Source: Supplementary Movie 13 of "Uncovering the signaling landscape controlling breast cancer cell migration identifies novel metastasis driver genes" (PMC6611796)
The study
The authors use siRNAs to knock down thousands of signalling genes one at a time in two highly motile human triple-negative breast cancer cell lines, Hs578T and MDA-MB-231, and measure how the cells move. Selected genes are then followed by live microscopy.

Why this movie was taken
It is part of the live single-cell migration assay. Hs578T cells stably expressing GFP (shown in grey; it marks the cells and is not a sensor) were transfected with siRNA against BPTF, a transcription factor linked to chromatin remodelling. About 65 h later they were reseeded on fibronectin-coated glass in full medium and filmed. Single panel, widefield fluorescence, 20x objective, 2x2 stitched fields, one frame every 12 min for about 12 h (63 frames), played at 10 frames per second. No clock or scale bar is printed. A mock-transfected Hs578T control is in a separate movie.

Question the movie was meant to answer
How do individual Hs578T cells move and what shapes do they take over these hours after BPTF siRNA treatment?

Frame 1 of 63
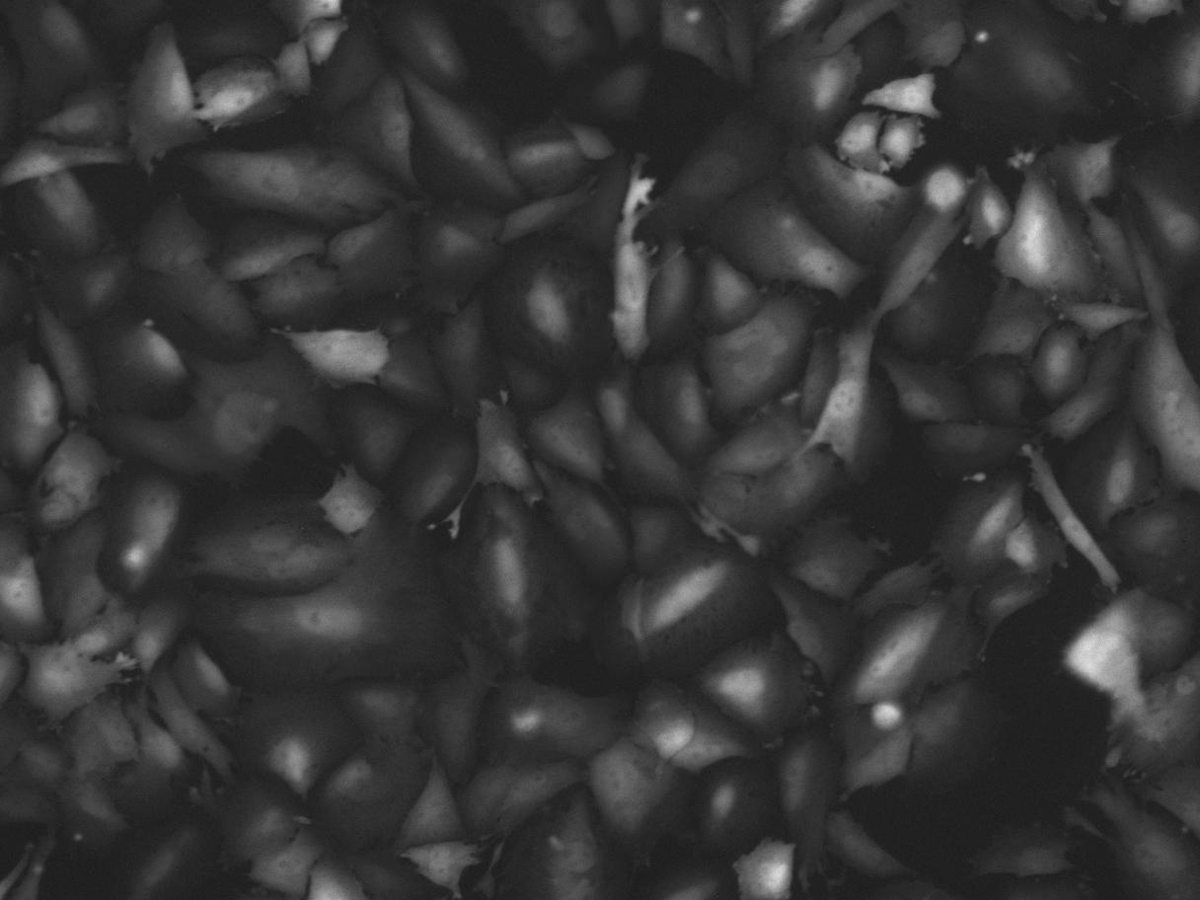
These Hs578T cells have attached and spread on fibronectin into a crowded, nearly confluent layer, with only a few cell-free gaps left to move into. Hs578T is a mesenchymal-like triple-negative line. Such cells typically crawl by pushing out actin-rich protrusions, gripping fibronectin through integrin adhesions, and using myosin contraction to pull the body forward and release the rear. The balance of these steps sets both shape and speed.

BPTF is the largest subunit of the NURF chromatin remodeller [PMC2570622], so its loss should act indirectly, through altered transcription of adhesion, cytoskeletal or cell-cycle genes. The movie asks how cells move and shape themselves once that programme has had about 65 h to change; the frame itself cannot show how complete the knockdown is.

Shapes are already mixed. Most cells are broad and flat with a thicker centre, where more GFP-filled cytoplasm lies in the light path. Others are narrow spindles. One long profile in the upper right narrows to a waist partway along, so it may be a single tailed cell or two cells touching end to end. Some cells have ragged edges that are probably retraction fibres or small protrusions. A few are compact and round, including an adjoining pair that could be recent daughters, though poor attachment or dying cells are alternatives. Brightness also varies with GFP expression, and one frame cannot reveal direction or speed.

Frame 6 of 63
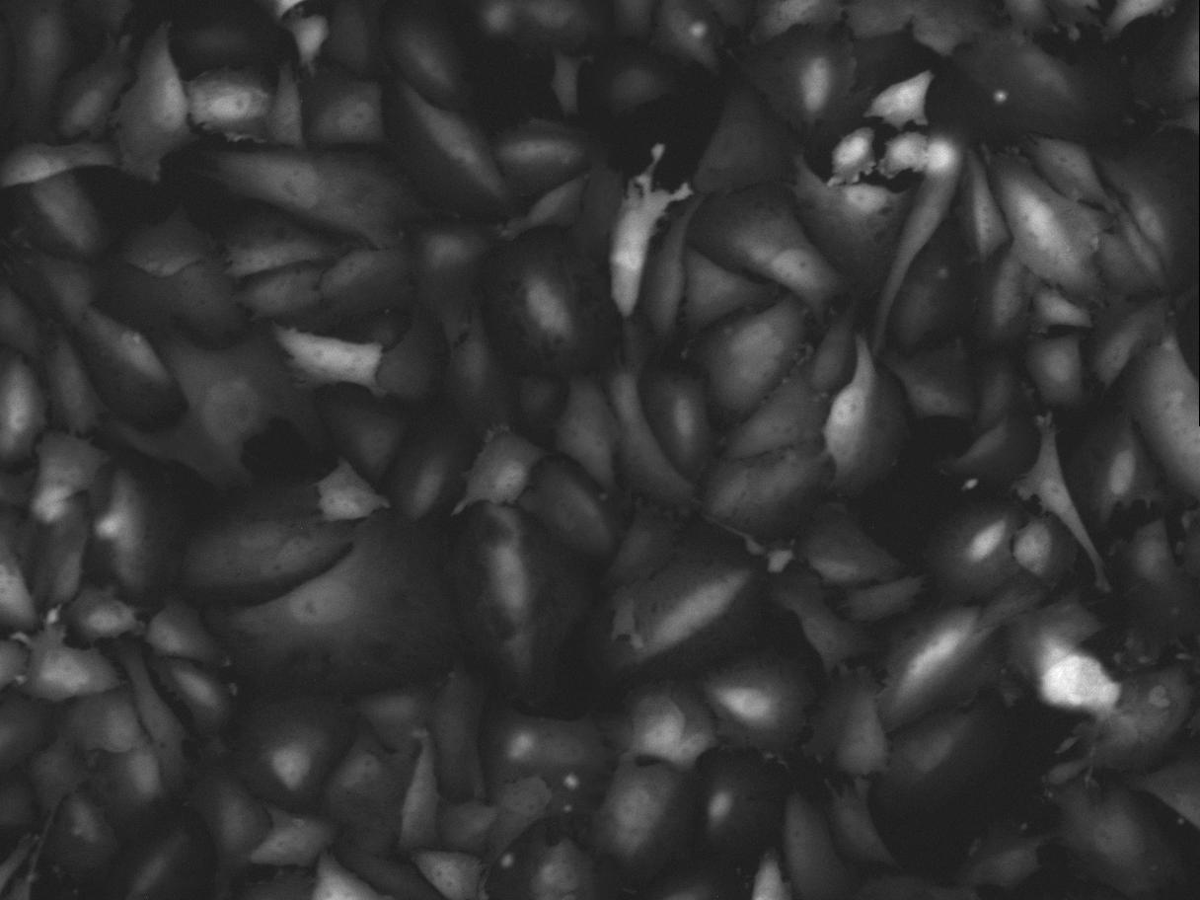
Over this hour the cells remodel their edges more than they travel. Most broad, flat cells change outline but keep roughly the same neighbours, so protrusion is active while net movement is modest. Crowding could cause this as well as the knockdown.

The spindle cell beside the right-hand gap begins as a smooth rod, then pushes out a side protrusion and becomes three-pointed, probably because actin assembly has opened a second front. The bright upper-central cell spreads branched protrusions at one end while its opposite end withdraws, consistent with adhesion at the front and myosin-driven rear release. Neighbours also extend into the large lower-right gap, narrowing it, as a very bright cell there draws in and becomes compact.

The long profile in the upper right has resolved into a tailed cell and a separate teardrop-shaped one, so it was probably two touching or overlapping cells, although a late post-division bridge is possible. The compact pair has become more ragged without spreading, which weakens the recent-daughters reading.

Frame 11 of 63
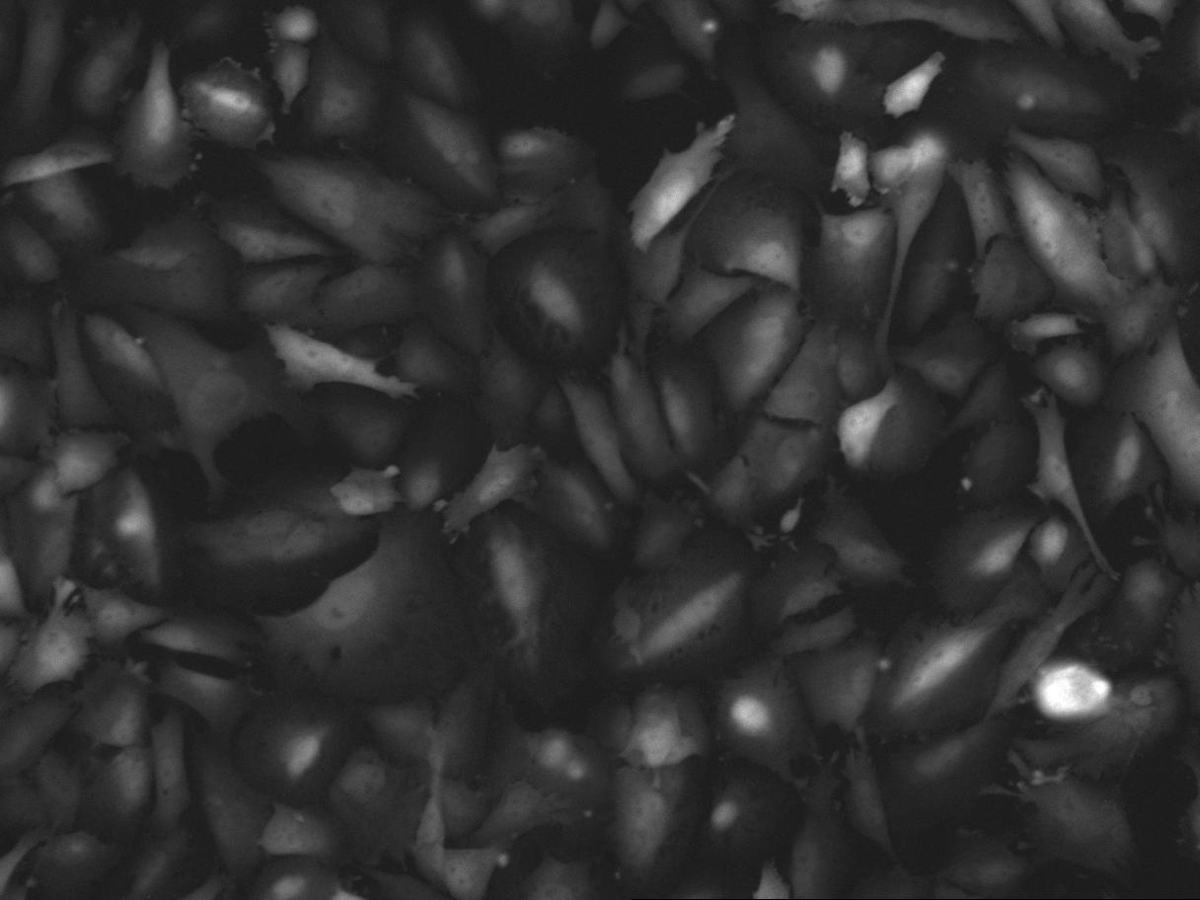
The layer now divides more clearly into a few cells that travel and many that reshape in place. The bright upper-central cell is the clearest mover: its branched front consolidates into one broad ragged edge along the gap while its rear keeps withdrawing, so the whole body shifts. Probably one protrusion has stabilised through new adhesions as contraction frees the back.

The three-pointed cell keeps its competing processes and gains little ground. The long-tailed cell likewise keeps its thin process and barely advances its thick end, perhaps because the process stays anchored. By contrast, the teardrop cell lost its point within about 12 minutes and then stayed compact.

The left member of the compact pair repeatedly changes between lobed and elongated shapes, so it is probably alive but poorly spread. The very bright lower-right cell becomes smoother and rounder; mitotic rounding and detachment both remain possible. Without the control, none of this can be assigned to BPTF loss.

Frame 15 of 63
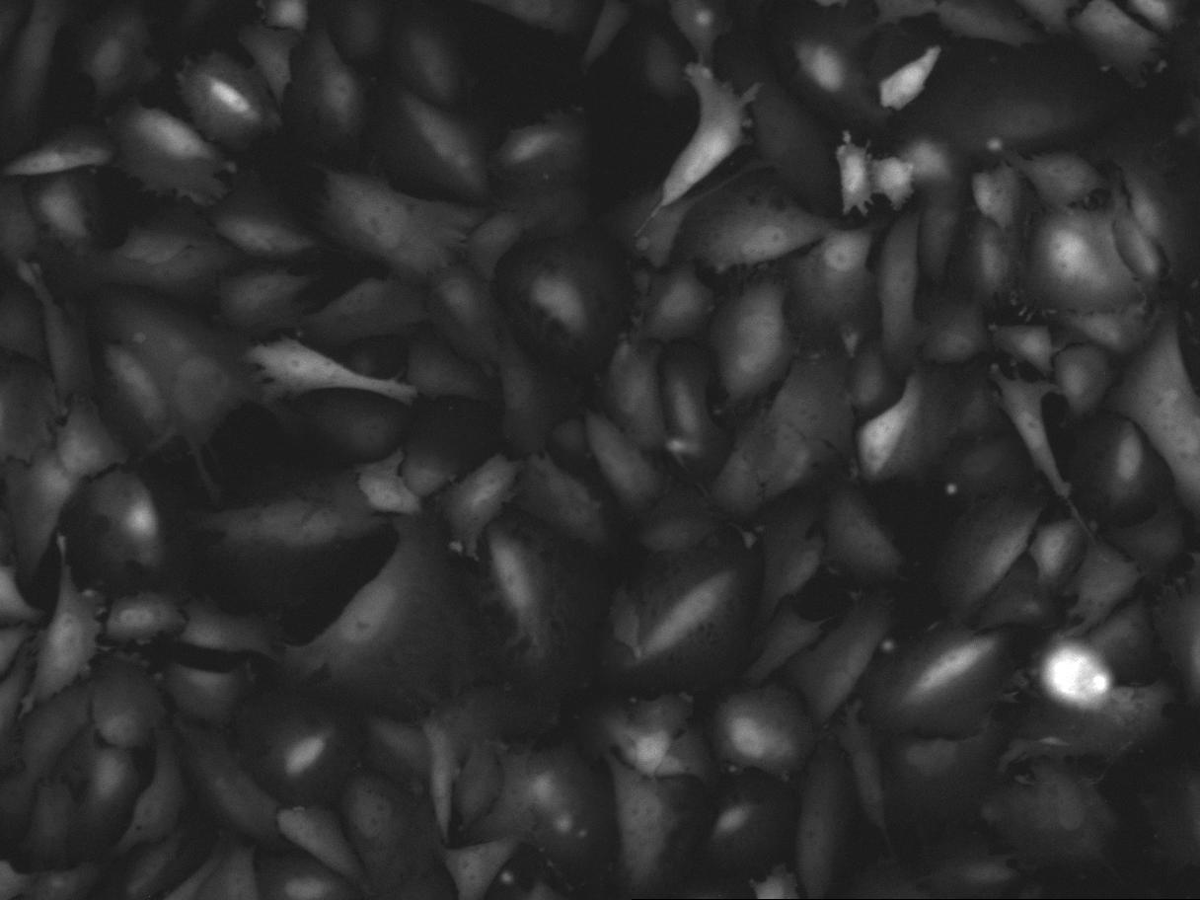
Polarity is still being renegotiated within tens of minutes, and rear release now decides which cells advance. The bright upper-central cell keeps moving into the gap, but its broad edge has forked again while its rear narrows to a thin strand. Competing protrusions probably pull at the front as the last rear adhesions resist myosin contraction. The narrow cell beside the right-hand gap also opens a forked front and draws its body away from its tail, so it now gains ground.

The long-tailed cell corrects the earlier reading: its thin process was not simply an anchored tail. The process widens as the opposite end leaves the compact cells, and cytoplasm shifts into it, leaving a broad spindle. In the upper left, a tailed cell loses its tail and spreads a ragged edge at the opposite end.

The compact pair stays ragged and nearly stationary. The very bright cell remains round without dividing, which makes ordinary mitosis less likely but does not exclude mitotic arrest.

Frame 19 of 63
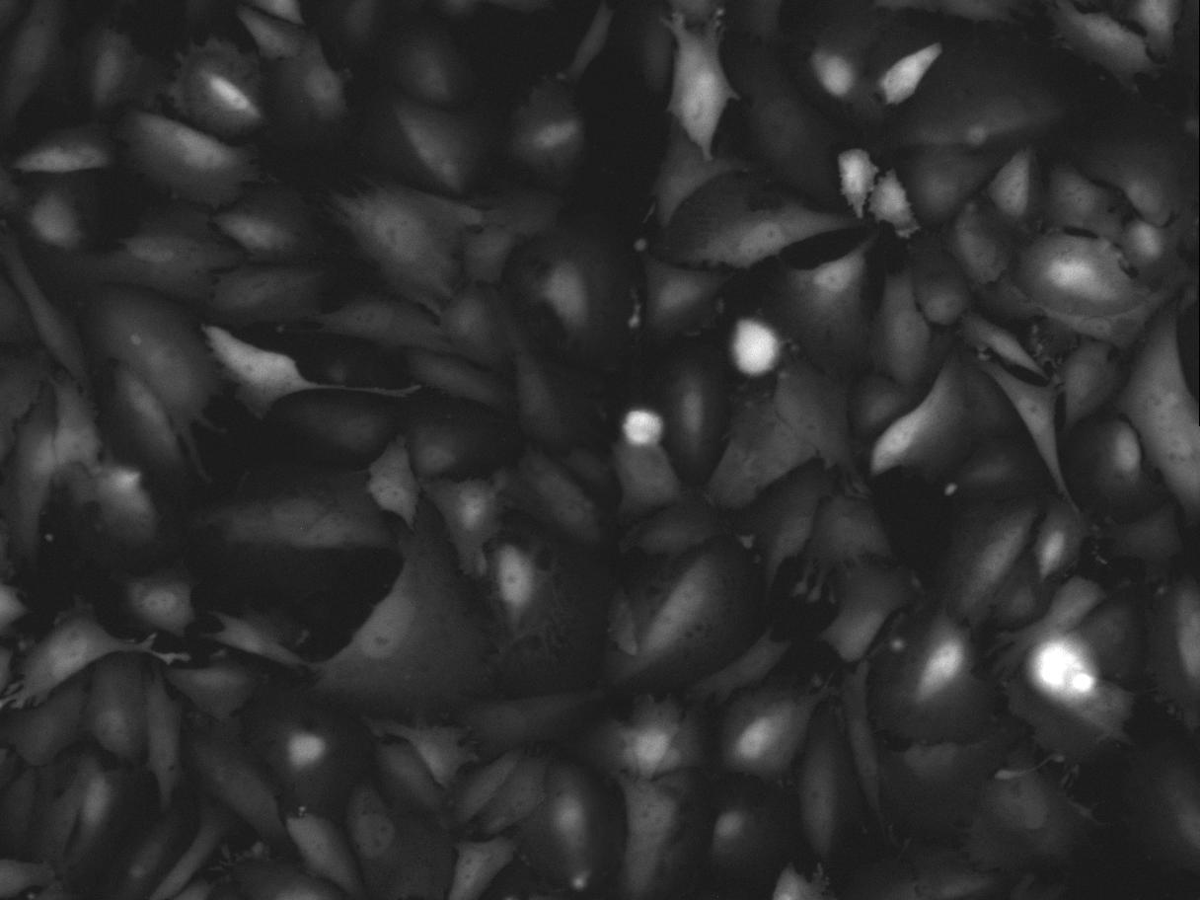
Two neighbouring cells in the central crowd now give up their spread shape, probably to enter mitosis. One broad oval cell first narrows, then becomes a smooth sphere within about 24 minutes. A flatter cell below and to its left rounds between two frames and then tightens further. Rounding gathers GFP-filled cytoplasm into a thicker body, so brighter signal need not mean more GFP. In mitosis, adhesion disassembly, cortical actomyosin tension and osmotic pressure drive this change; detachment or death remains possible until daughters appear.

Crawling continues alongside. The upper-central cell finally releases its rear strand, and its body advances behind the forked front, supporting rear adhesion as the brake. Left of centre, a tailed cell pushes its ragged front into free space while its tail stretches, so protrusion outpaces rear release. Two large cells near the compact pair separate along a widening slit, probably through edge retraction.

The very bright lower-right cell stays round without visibly dividing.

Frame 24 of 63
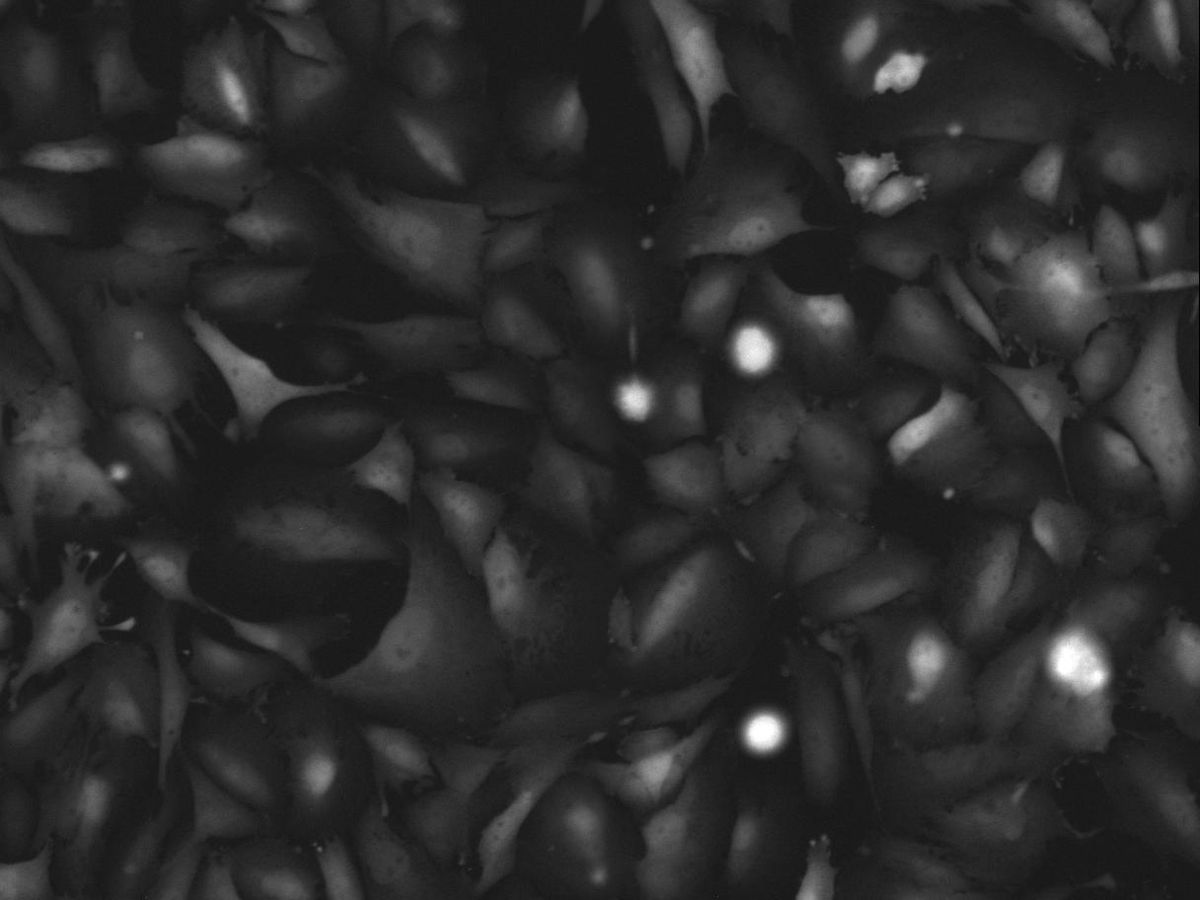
Rounding spreads to a third cell, but the first two still produce no visible daughters. A well-spread cell near the lower centre becomes a smooth sphere within one 12-minute interval, consistent with mitotic entry. The upper of the earlier spheres stays round for the whole hour, so it may be in a long mitosis. Its smaller neighbour instead shifts and carries a thin, straight strand, probably a tether or retraction fibre; this weakens mitosis for that cell and favours poor attachment.

Elsewhere, cells change axis as well as position. Beside the central gap, a cell with an upright body turns crosswise and flattens into a smooth oval, partly filling the space. The tailed cell left of centre shortens its tail, but its front narrows and a side protrusion opens, so rear release did not preserve a single front. The upper-central migrator keeps advancing and is leaving the field. The slit near the compact pair opens into a rounded gap.

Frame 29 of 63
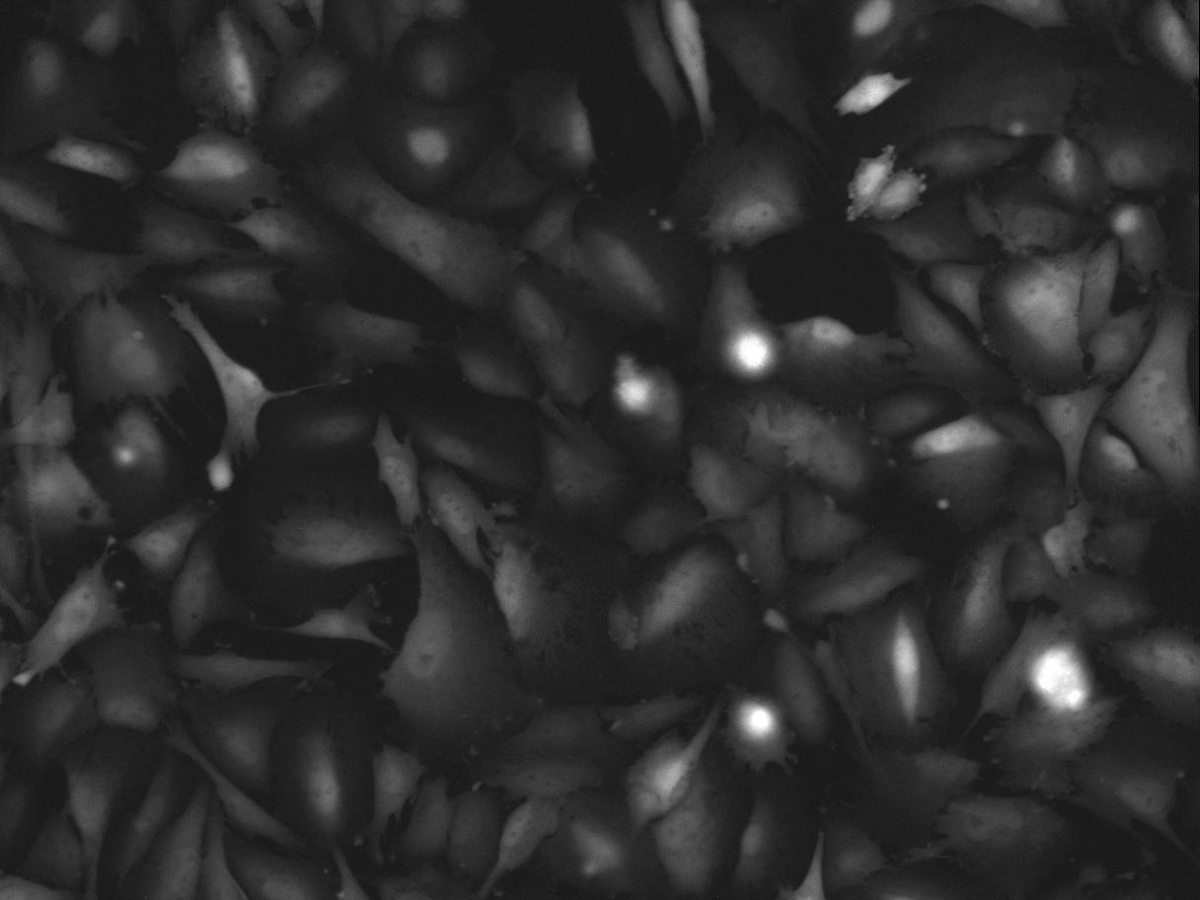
The cells now mostly change axis by redistributing their bodies within flat lamellae. Beside the right-hand gap, the cell with a broad fan turns its thick ridge from diagonal to nearly crosswise. The cell left of the very bright one stretches its lobed centre into a narrow ridge over about 48 minutes while its flat skirt persists on both sides; probably opposing lamellae balance, so it reshapes without travelling.

Retraction opens space quickly near the compact pair: the cell above loses its pointed process and the one below draws back, so the gap widens mainly within 36 minutes, probably through adhesion loss under tension. At lower left, a branched cell withdraws competing protrusions and becomes a spindle. The tailed cell left of centre extends a bulb-tipped lower process while its upper tail stays attached, so it elongates.

The lower-centre sphere shrinks and gains a ragged edge without visible daughters, weakening ordinary mitosis; re-spreading, blebbing or an underlying neighbour could explain that edge. The upper sphere remains round.

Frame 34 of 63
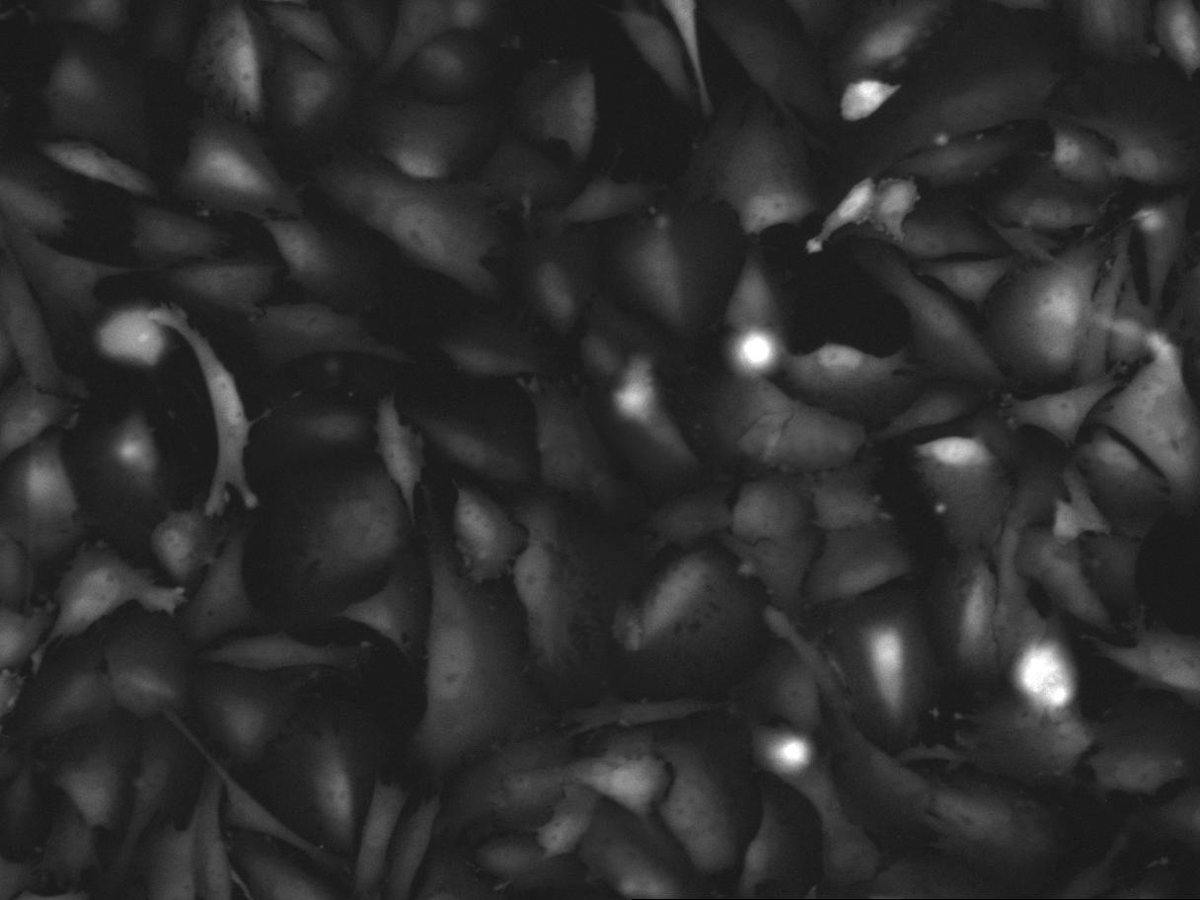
Spread and compact states now interconvert in both directions, as adhesion loss collapses one cell while a poorly spread one repolarises. Beside the tailed cell left of centre, a flat cell draws in its ragged margin and becomes a bright, lumpy body within about 24 minutes, then stays compact. Contraction probably outpaced adhesion; mitotic rounding is possible, but its uneven outline fits less well. The tailed cell withdraws its side process and loses its lower bulb, bending into a smooth arc around the vacated space. Its ends probably stay anchored while its sides contract.

The left member of the compact pair sends a tapering, bulb-tipped process into the rounded gap, confirming that it is alive and able to polarise.

The lower-centre sphere loses its ragged fringe and shifts away, further weakening the mitosis reading; it may be crawling or riding on a neighbour. The upper sphere and very bright cell still show no daughters, and the two ridge-bearing cells reshape almost in place.

